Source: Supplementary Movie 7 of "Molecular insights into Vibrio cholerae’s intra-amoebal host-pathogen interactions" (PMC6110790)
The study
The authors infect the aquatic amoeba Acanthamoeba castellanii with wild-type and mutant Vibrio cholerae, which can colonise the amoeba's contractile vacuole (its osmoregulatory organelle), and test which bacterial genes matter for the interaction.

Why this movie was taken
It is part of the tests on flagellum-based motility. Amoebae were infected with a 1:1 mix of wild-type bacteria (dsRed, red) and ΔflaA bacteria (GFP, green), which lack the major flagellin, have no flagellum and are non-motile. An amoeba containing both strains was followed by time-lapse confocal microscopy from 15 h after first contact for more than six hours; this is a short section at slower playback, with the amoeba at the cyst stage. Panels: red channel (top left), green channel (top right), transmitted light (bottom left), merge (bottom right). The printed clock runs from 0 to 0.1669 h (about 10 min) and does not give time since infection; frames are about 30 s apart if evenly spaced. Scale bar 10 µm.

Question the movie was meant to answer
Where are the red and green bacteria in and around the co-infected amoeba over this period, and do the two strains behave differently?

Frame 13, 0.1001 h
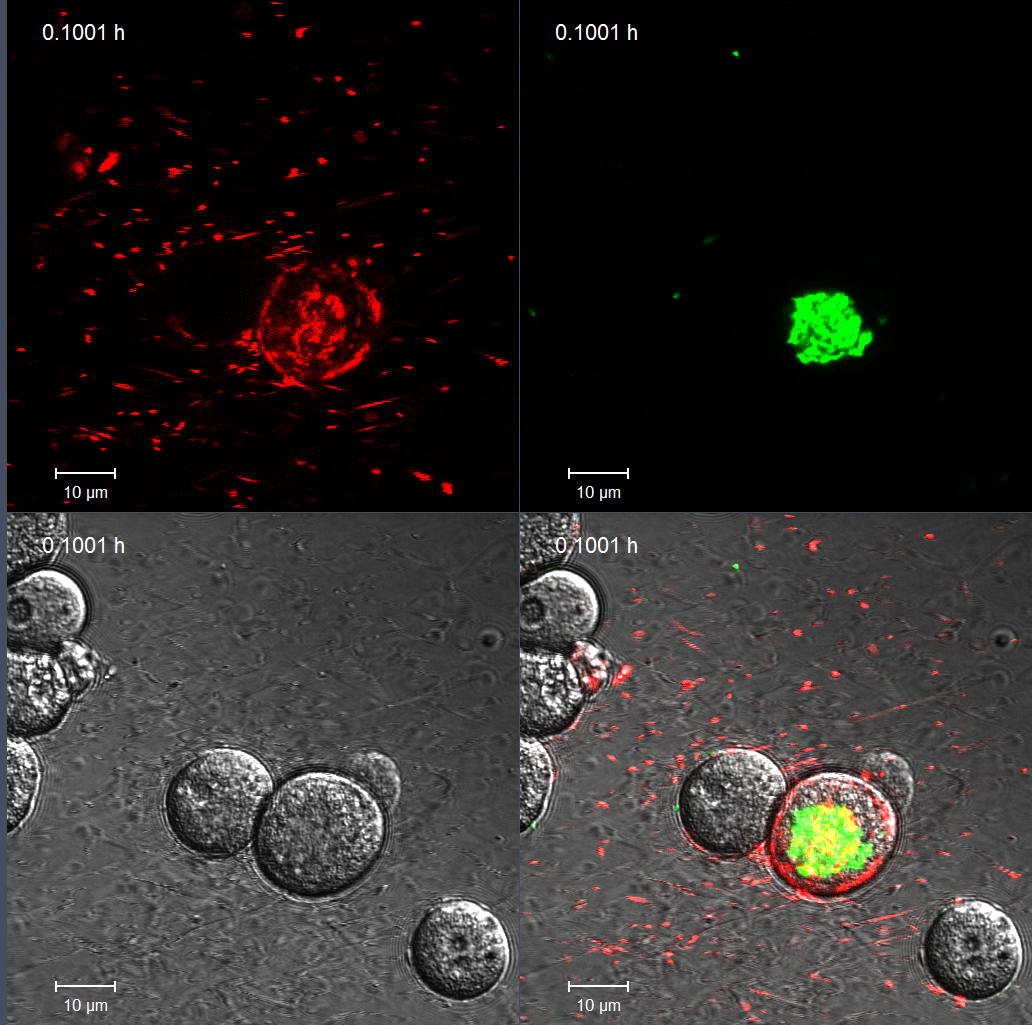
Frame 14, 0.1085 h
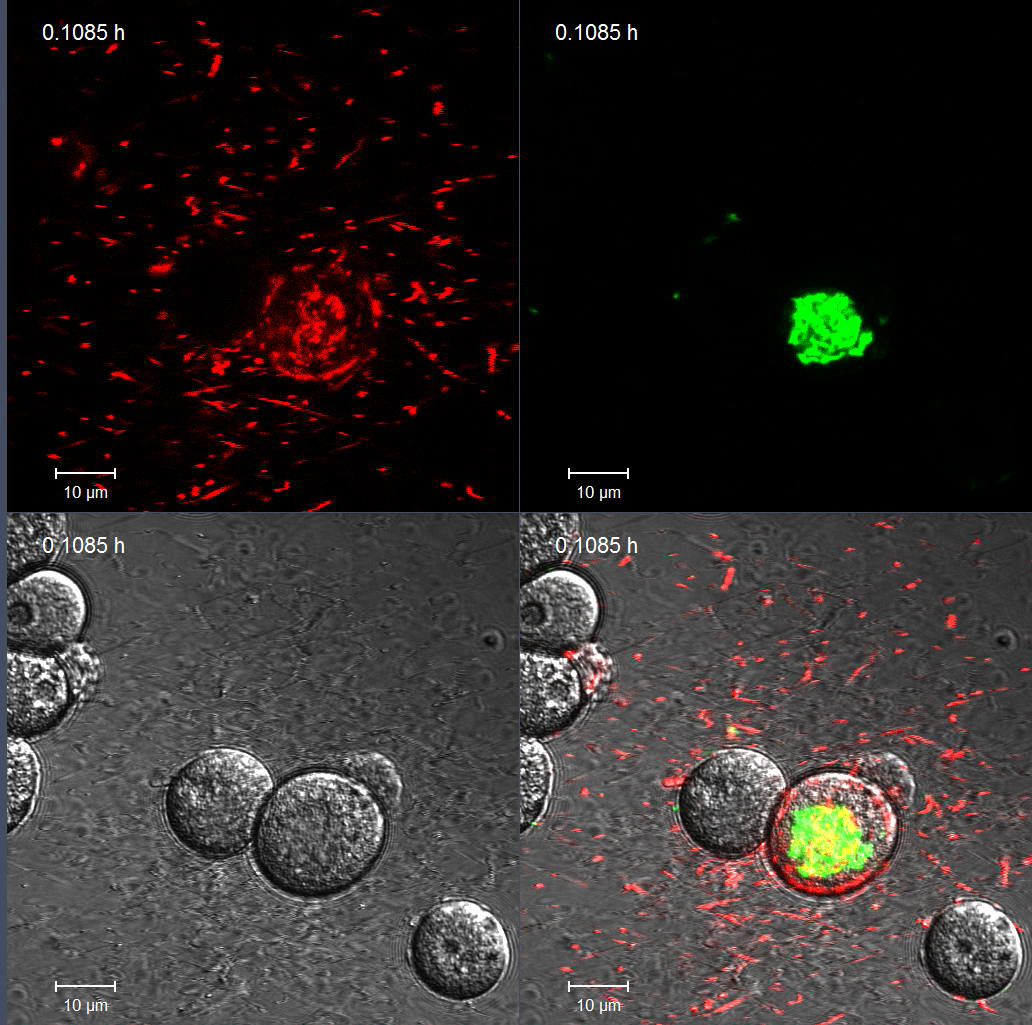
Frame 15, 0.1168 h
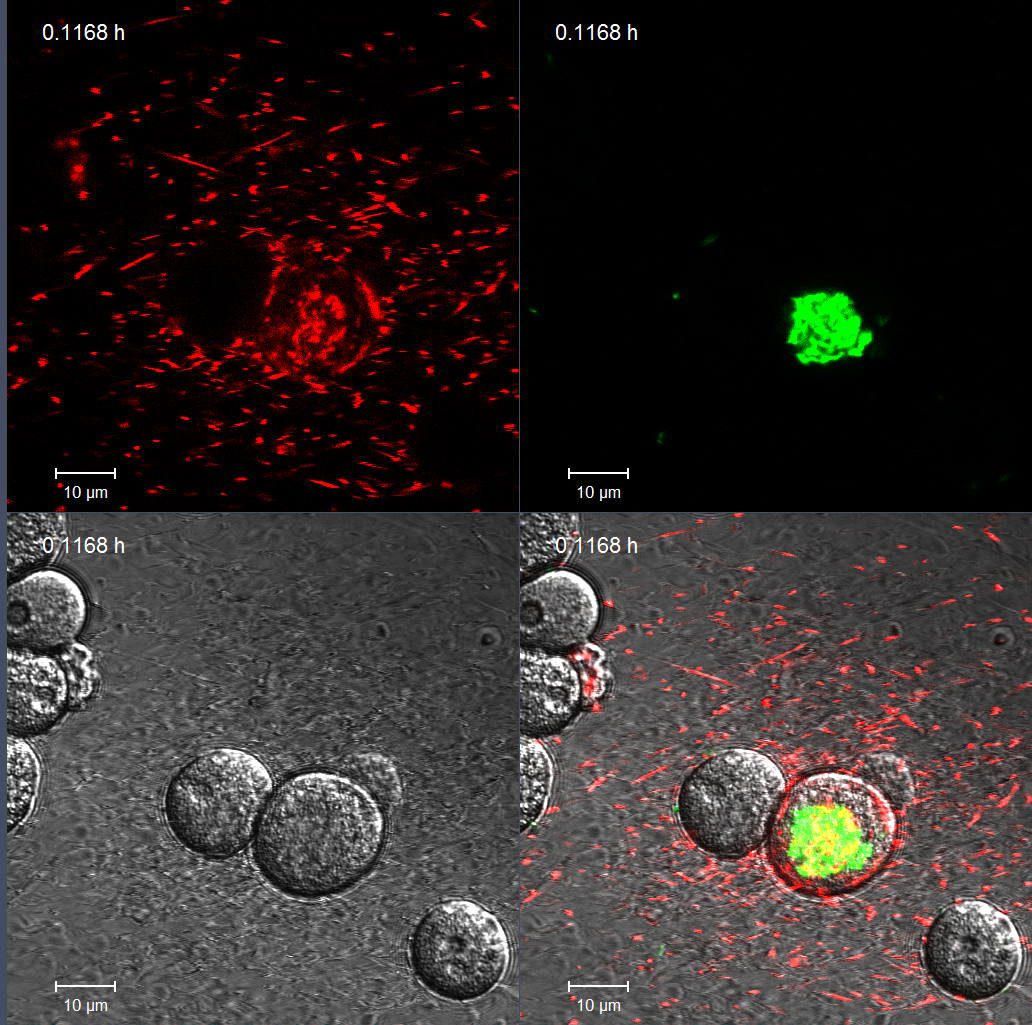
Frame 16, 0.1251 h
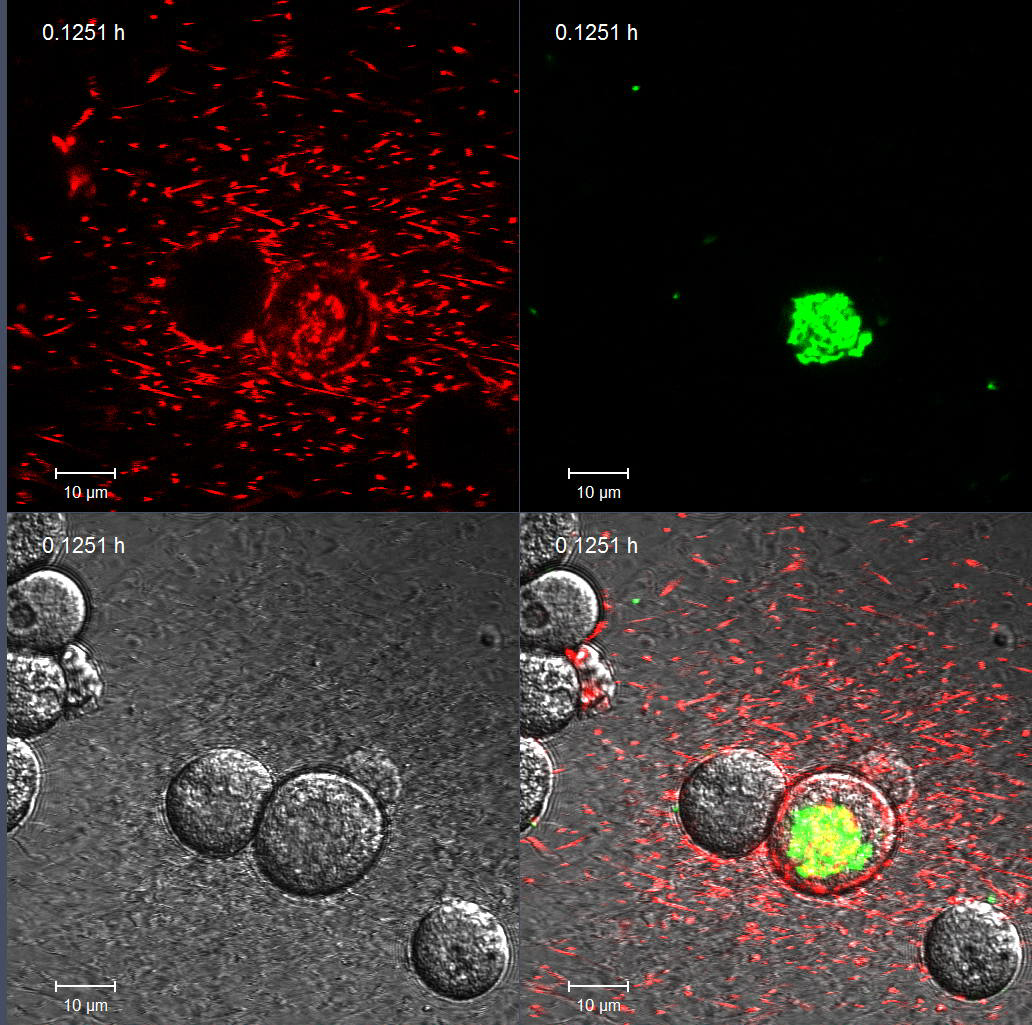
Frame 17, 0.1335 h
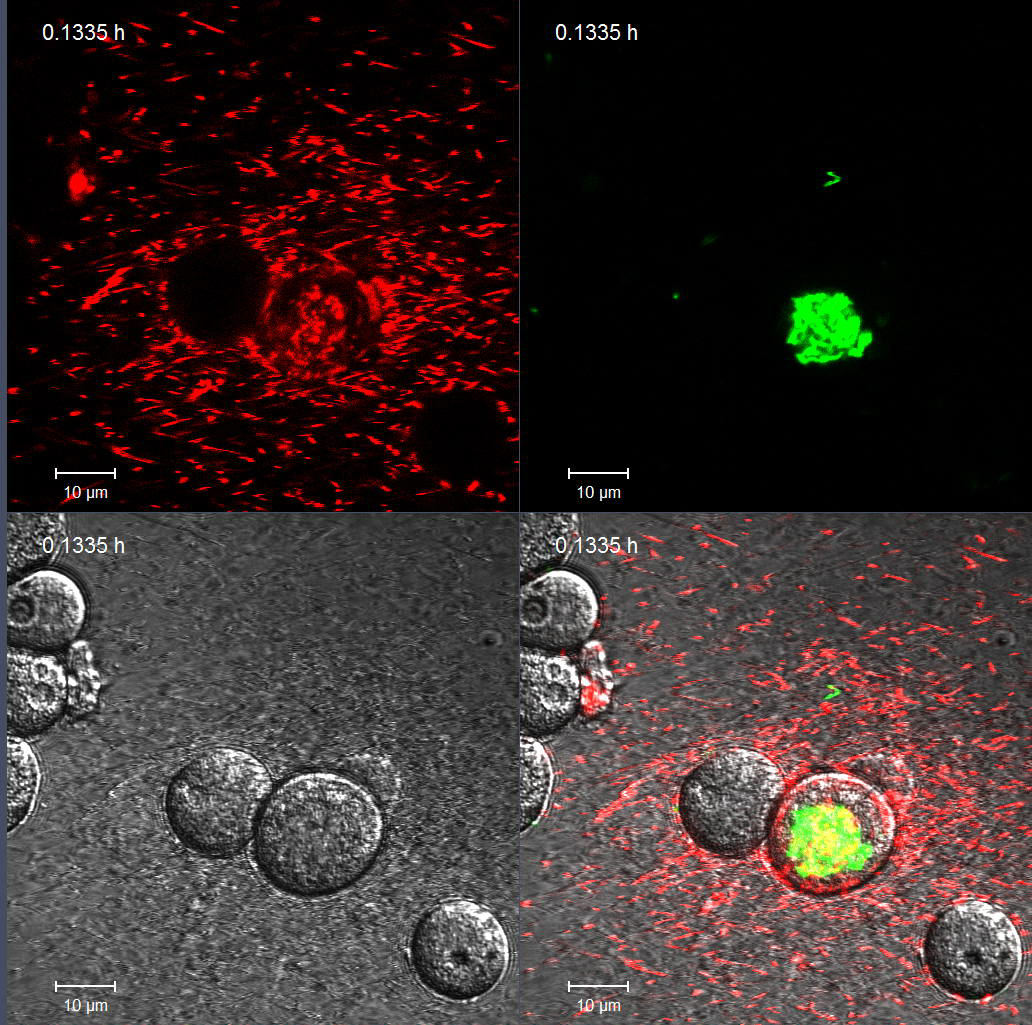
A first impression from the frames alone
Swimmers concentrate around rounded amoebae after first arriving more evenly. Seen: the newcomers in frame 11 are widely scattered, whereas by frames 16 and 17 they are densest around the pair and outline the larger neighbour, then even out again by frame 21. Inference: the order (even first, then focused, then relaxed) suggests a brief attraction to material leaking from an amoeba, more than simple trapping at walls, which should scale with swimmer number from the start. The separate round amoeba is also crowded, so the cue need not come from the infected host. Surface trapping and a source on this side of the field remain possible.

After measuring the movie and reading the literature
Swimming cholera bacteria briefly crowd an infected amoeba
In one recorded event lasting about five minutes, swimming cholera bacteria crowded around an infected amoeba cyst and then left, while in the imaged slice the bacteria inside the cyst showed no lasting decrease, so many of the swimmers may have come from the surrounding water and not from the cyst.

What cannot be tested here comes first: this is one event in one optical plane, with no chemotaxis mutant, permeability dye, beads or tracks. Cause and origin of the swimmers are inferred.

A cyst holding red motile and green non-motile V. cholerae sits for hours with about five red bacteria in view outside. Within about three minutes the count climbs to 556, then falls to 67 in two. The first reader said the newcomers arrive evenly, gather around amoebae and even out, suggesting attraction to leaking material.

The gathering is real, but not where the reader put it. Bacteria touching the surface are just as over-represented in 134 quiet frames (5.2 times far density) as at the peak (4.3). What belongs to the event is a broad halo: 3.0 times far density at 3-8 um and 2.5 times at 8-15 um, against 1.2 and 0.85 at rest with the same cells in place. The halo relaxes as swimmers leave, in red area and in transmitted light. Sharpening beforehand is clear only in red area, and raw counts fit a constant profile, though counting loses cells beside the host when crowded. The initial evenness rests on 48 cells and is not established.

The one separate amoeba is not a second focus. The halo is centred on the host at the peak, but nearer the junction with its neighbour early on.

The unexpected part is the source. The paper shows this moment as escape from a lysed cyst (Fig. 6c). In the imaged plane, haze-corrected red inside the host is 1.07 of baseline as the surge starts, 0.98 midway, 1.09 at the peak and 1.02 at the end, while red outside reaches 5.9 times the host's content. The same measure does see the vacuole emptying in Movie 6. Against this reading, red outside the green cluster dips from 1.20 to 0.98 during the rise before recovering, so some escape is possible, as is release at other depths. The paper's permeable cysts also remain full (Fig. 5a). Recruitment of free swimmers is the better fit, not a proof.

Fast, transient, chemotaxis-dependent crowding at damaged cells is known for Pseudomonas at wounds (PMC4816407); a Vibrio briefly surrounds dinoflagellates (PMC13263038). What remains new is the cholera-amoeba case and the doubt it raises about this movie. A deciding test: differently coloured wild-type and chemotaxis-deficient swimmers outside cysts colonised by a third colour, with a permeability dye and full-depth imaging.

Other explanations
A. Escape from the lysed cyst, the paper's reading (about 25% as main source). For: timing, centre, the frame 11-15 dip. Against: no lasting loss inside in the imaged plane, sixfold more red outside than inside, outline intact. Not excluded: release from other depths, or release plus retention.
B. Trapping at walls or in the crevice (about 5% alone; a real contributor). For: a surface layer of 1.3-1.8x at the separate cyst and the neighbour's far side, and a 0-3 um excess at rest of 5.2x. Against: no 3-15 um halo at rest or around the separate cyst.
C. A passing group, or the blebbing cell at the left edge (about 5%). For: red there rises from 9 to 30 units. Against: as centre it explains nothing (1.5 log units), and the left edge is among the sparser regions.
D. Focus or display artefact: rejected; green and host signal are steady and transmitted light confirms the surge. Crowding biases counts against the focus.

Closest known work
Nearest opened: PMC4816407: Pseudomonas aeruginosa swims to wounded epithelial cells within 20 s, peaks at 2-5 min, relaxes by 15 min; abolished without che genes and in non-flagellated bacteria. Same: fast, transient crowding at damaged cells. Differs: species, mechanical wound, genetics and dye done there.
PMC13263038 (opened in passages): Vibrio atlanticus briefly surrounds dinoflagellates at high density without entering; it likens this to clustering around lysed ciliates (Blackburn 1998, not opened). Differs: algal prey attacked from outside.
PMC6110790 (source, opened): same event read as escape.
Seen in search only: PMC7534058, PMC11940527, PMC12202767.
Left as new: a halo around one V. cholerae-colonised Acanthamoeba cyst, and no lasting loss inside it, in an event published as escape. I found no such report in searches; the group's 2016 paper was not found in the open library and is unchecked.

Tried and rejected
Near-surface (0-3 um) enrichment as a sign of the event: dropped, since it is equally strong in 134 quiet frames. Constant enrichment: not rejected by raw counts, but the counter is biased by crowding. 'Even first': under-sampled. Separate amoeba as second focus: rejected. Left-edge cell as source: rejected. Saturation hiding a host loss: 1-2% of pixels saturated; and the raw rise inside the host at the peak is partly haze, now subtracted. Swimming direction could not be measured.

